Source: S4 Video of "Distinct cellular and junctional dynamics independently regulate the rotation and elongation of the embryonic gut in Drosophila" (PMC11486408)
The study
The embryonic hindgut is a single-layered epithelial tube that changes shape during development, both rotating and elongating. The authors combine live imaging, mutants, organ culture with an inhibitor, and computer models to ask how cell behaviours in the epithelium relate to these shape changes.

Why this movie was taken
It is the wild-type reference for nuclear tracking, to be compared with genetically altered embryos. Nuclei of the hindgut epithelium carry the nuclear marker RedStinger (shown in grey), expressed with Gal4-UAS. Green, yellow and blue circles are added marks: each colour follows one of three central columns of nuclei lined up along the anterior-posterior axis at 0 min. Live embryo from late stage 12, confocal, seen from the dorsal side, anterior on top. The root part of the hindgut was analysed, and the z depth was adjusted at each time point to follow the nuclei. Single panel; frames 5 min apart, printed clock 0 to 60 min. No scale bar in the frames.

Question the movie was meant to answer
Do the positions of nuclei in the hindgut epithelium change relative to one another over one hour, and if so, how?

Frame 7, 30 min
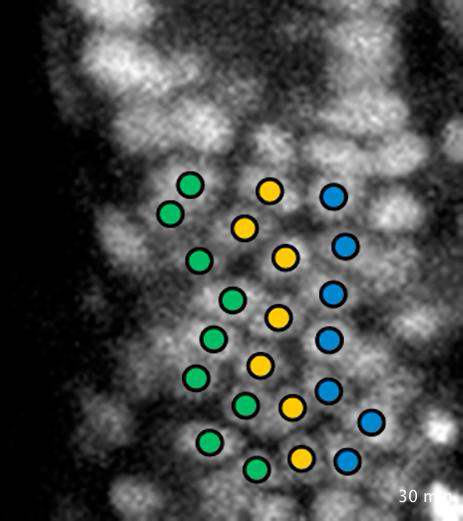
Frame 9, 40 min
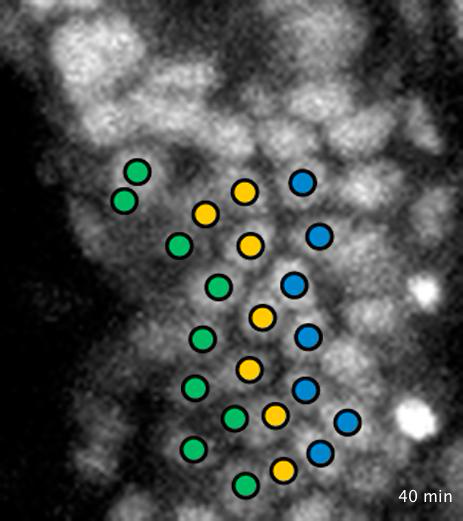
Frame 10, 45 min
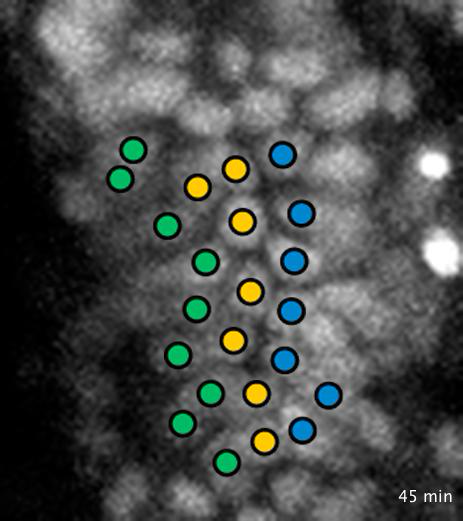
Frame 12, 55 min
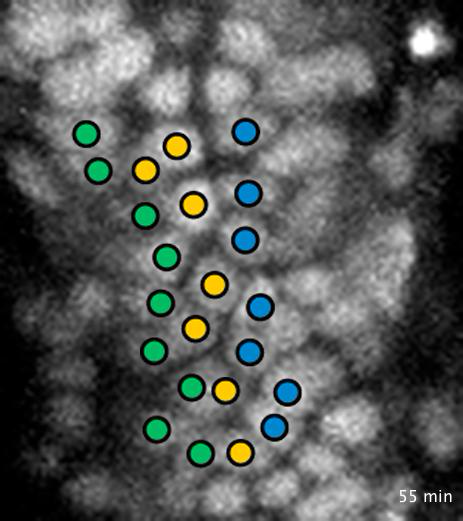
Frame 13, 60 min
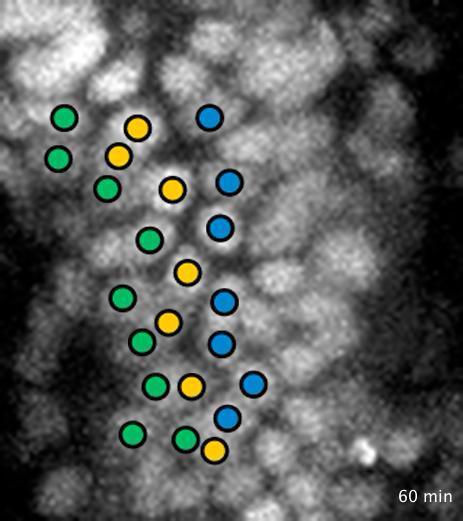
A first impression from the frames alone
Much of the lengthening is concentrated in one transverse band that opens column by column. The notes list the widening gaps separately, but by 60 min they lie at nearly the same axial level across all three columns. They open in sequence: middle 3-4 from about 40 min, right 3-4 by 50-55 min, and left 4-5 only at 60 min. Gaps such as right 4-5 and 6-7 hardly change. Lengthening may therefore pass across the tube as a local zone of stretching or cell insertion instead of being uniform convergent extension. The right 1-2 gap and some posterior middle gaps also widen, so the band is not the only source.

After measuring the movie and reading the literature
Uneven gut gaps fit ordinary cell exchange
In one wild-type fly embryo the hindgut patch lengthens unevenly and one gap opens as two side cells move between two cells that were one above the other, but a transverse stretch zone crossing the tissue in order is not shown, and the unevenness is barely more than even stretching plus cell jitter would give.

A transverse zone of stretching that crosses the wild-type hindgut column by column is not established in this movie. Only 2 of the 3 columns open a gap at about the same level, the order is not as described, and there is one wild-type embryo.

I followed all 23 marked nuclei. Middle 3-4 grows from 52 to 83 px, right 3-4 from 45 to 74 and right 1-2 from 42 to 65. Left 4-5 jumps only in the last frame; on averaged frames the left column lengthens most further back, at 5-6. Middle 3-4 is already rising at 20-25 min, and left 3-4 lengthens by 15-20 min, before the right gap.

A band fits somewhat better than even stretch at 60 min (slope 1.54 against 1.12, search-corrected p 0.04), but p is 0.08 when the last three frames are averaged, and support goes when the posterior row is dropped (F 0.8). The search does find a strong injected band every time. None of four other tracked movies shows such a band at this level for both averages.

At 1 of the 3 clearly widened gaps a familiar process is visible. As middle 3 and 4 part (54 to 84 px), left 4 and right 3 approach (110 to 71 px) and come to lie between them. The area they enclose fluctuates but does not clearly grow. This is the nuclear picture of a T3-to-T1 exchange and speaks against a fold or simple stretching as the sole cause there. It is not proof. Even stretching plus shuffled scatter gives about as many such pairs (1.9 expected, 3 of 48 seen, p 0.27), and the joint change in this quartet has p 0.012 before allowing for its choice after looking. The Par-3 mutant movie has 5 of 59 such pairs although the paper reports few intercalations there. Junctions are not labelled, and I saw no clear nucleus entering the right 3-4 gap, so its cause is open. Depth was adjusted by hand at each time point, and the wall is curved in side views, so changing tilt may add to the apparent stretch.

The source paper attributes elongation to cell exchange, in 9.3% of wild-type cells, and Inaki and colleagues described touching cells separated by an intervening cell. Neither maps axial stretch by position in the passages and figures I read. The most economical reading is ordinary convergent extension with nuclear scatter, sampled sparsely. A mild regional excess remains possible but untested.

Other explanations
1. Even stretch plus nuclear jitter or marking error with no special local event: about 0.2 (the shuffle reproduces the exchange count and nearly all single gaps). Against: middle 3-4 trends steadily over 13 frames with 4 px scatter, and the joint change has p 0.012 uncorrected.

2. True transverse zone of higher stretch crossing the tube: about 0.07. For: p 0.04 at 60 min, slope 1.40 against 1.07-1.22 elsewhere. Against: p 0.08 averaged, F 0.8 without the posterior row, left column maximal elsewhere, wrong order.

3. Fold, slope or focal change as the main cause: about 0.08. For: z depth was reset at each time point, S1 Fig Y-Z views show a curved wall, DV depth falls, patch determinant 1.14. Against: the diamond at middle 3-4 narrows sideways. Not tested in 3D: the movie is one plane per time.

4. Insertion from outside the columns or cell lengthening: not needed at middle 3-4; not excluded at right 1-2, where one adjoining triangle has area ratio 2.43, or at right 3-4.

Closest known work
Nearest opened: PMC5997448 (Inaki 2018). Same tissue and nuclear tracking; cells in contact become separated by an intervening cell (9.2% in wild type), without left-right bias, most vanishing boundaries within 10 degrees, elongating the gut. This matches what middle 3-4 looks like. Left as new: only the axial map of gaps in one embryo, which is not significant after averaging.
PMC11486408 (source, opened): same movie and mechanism; no axial map.
PMC4251826 (renal tubule; abstract only): circumferential intercalation elongates a tube, with a distal-to-proximal signalling gradient.
PMC4915814 (germ band; abstract only): intercalation concentrated at stripe boundaries, another tissue.

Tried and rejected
- Two-knot stretch fit: p 0.005, but driven by the collapsed posterior edge (final slope -0.54), so not evidence for a band.
- Chance alignment: one random gap per column falls within 0.15 of the length in about 6% of triples; not used, since gaps were chosen after looking.
- Exchange count as evidence: rejected; 3 of 48 against 1.9 expected, and other movies 2/42, 2/61, 0/58, 5/59, none above chance.
- Entry of an unmarked nucleus at right 3-4: looked for in enlarged frames, not seen clearly.
- Mark placement: at 60 min all 23 rings are brighter than the patch mean; at other times some are not, e.g. left 8 at 0 min.
- A check failed on a syntax error and was rerun as a check.

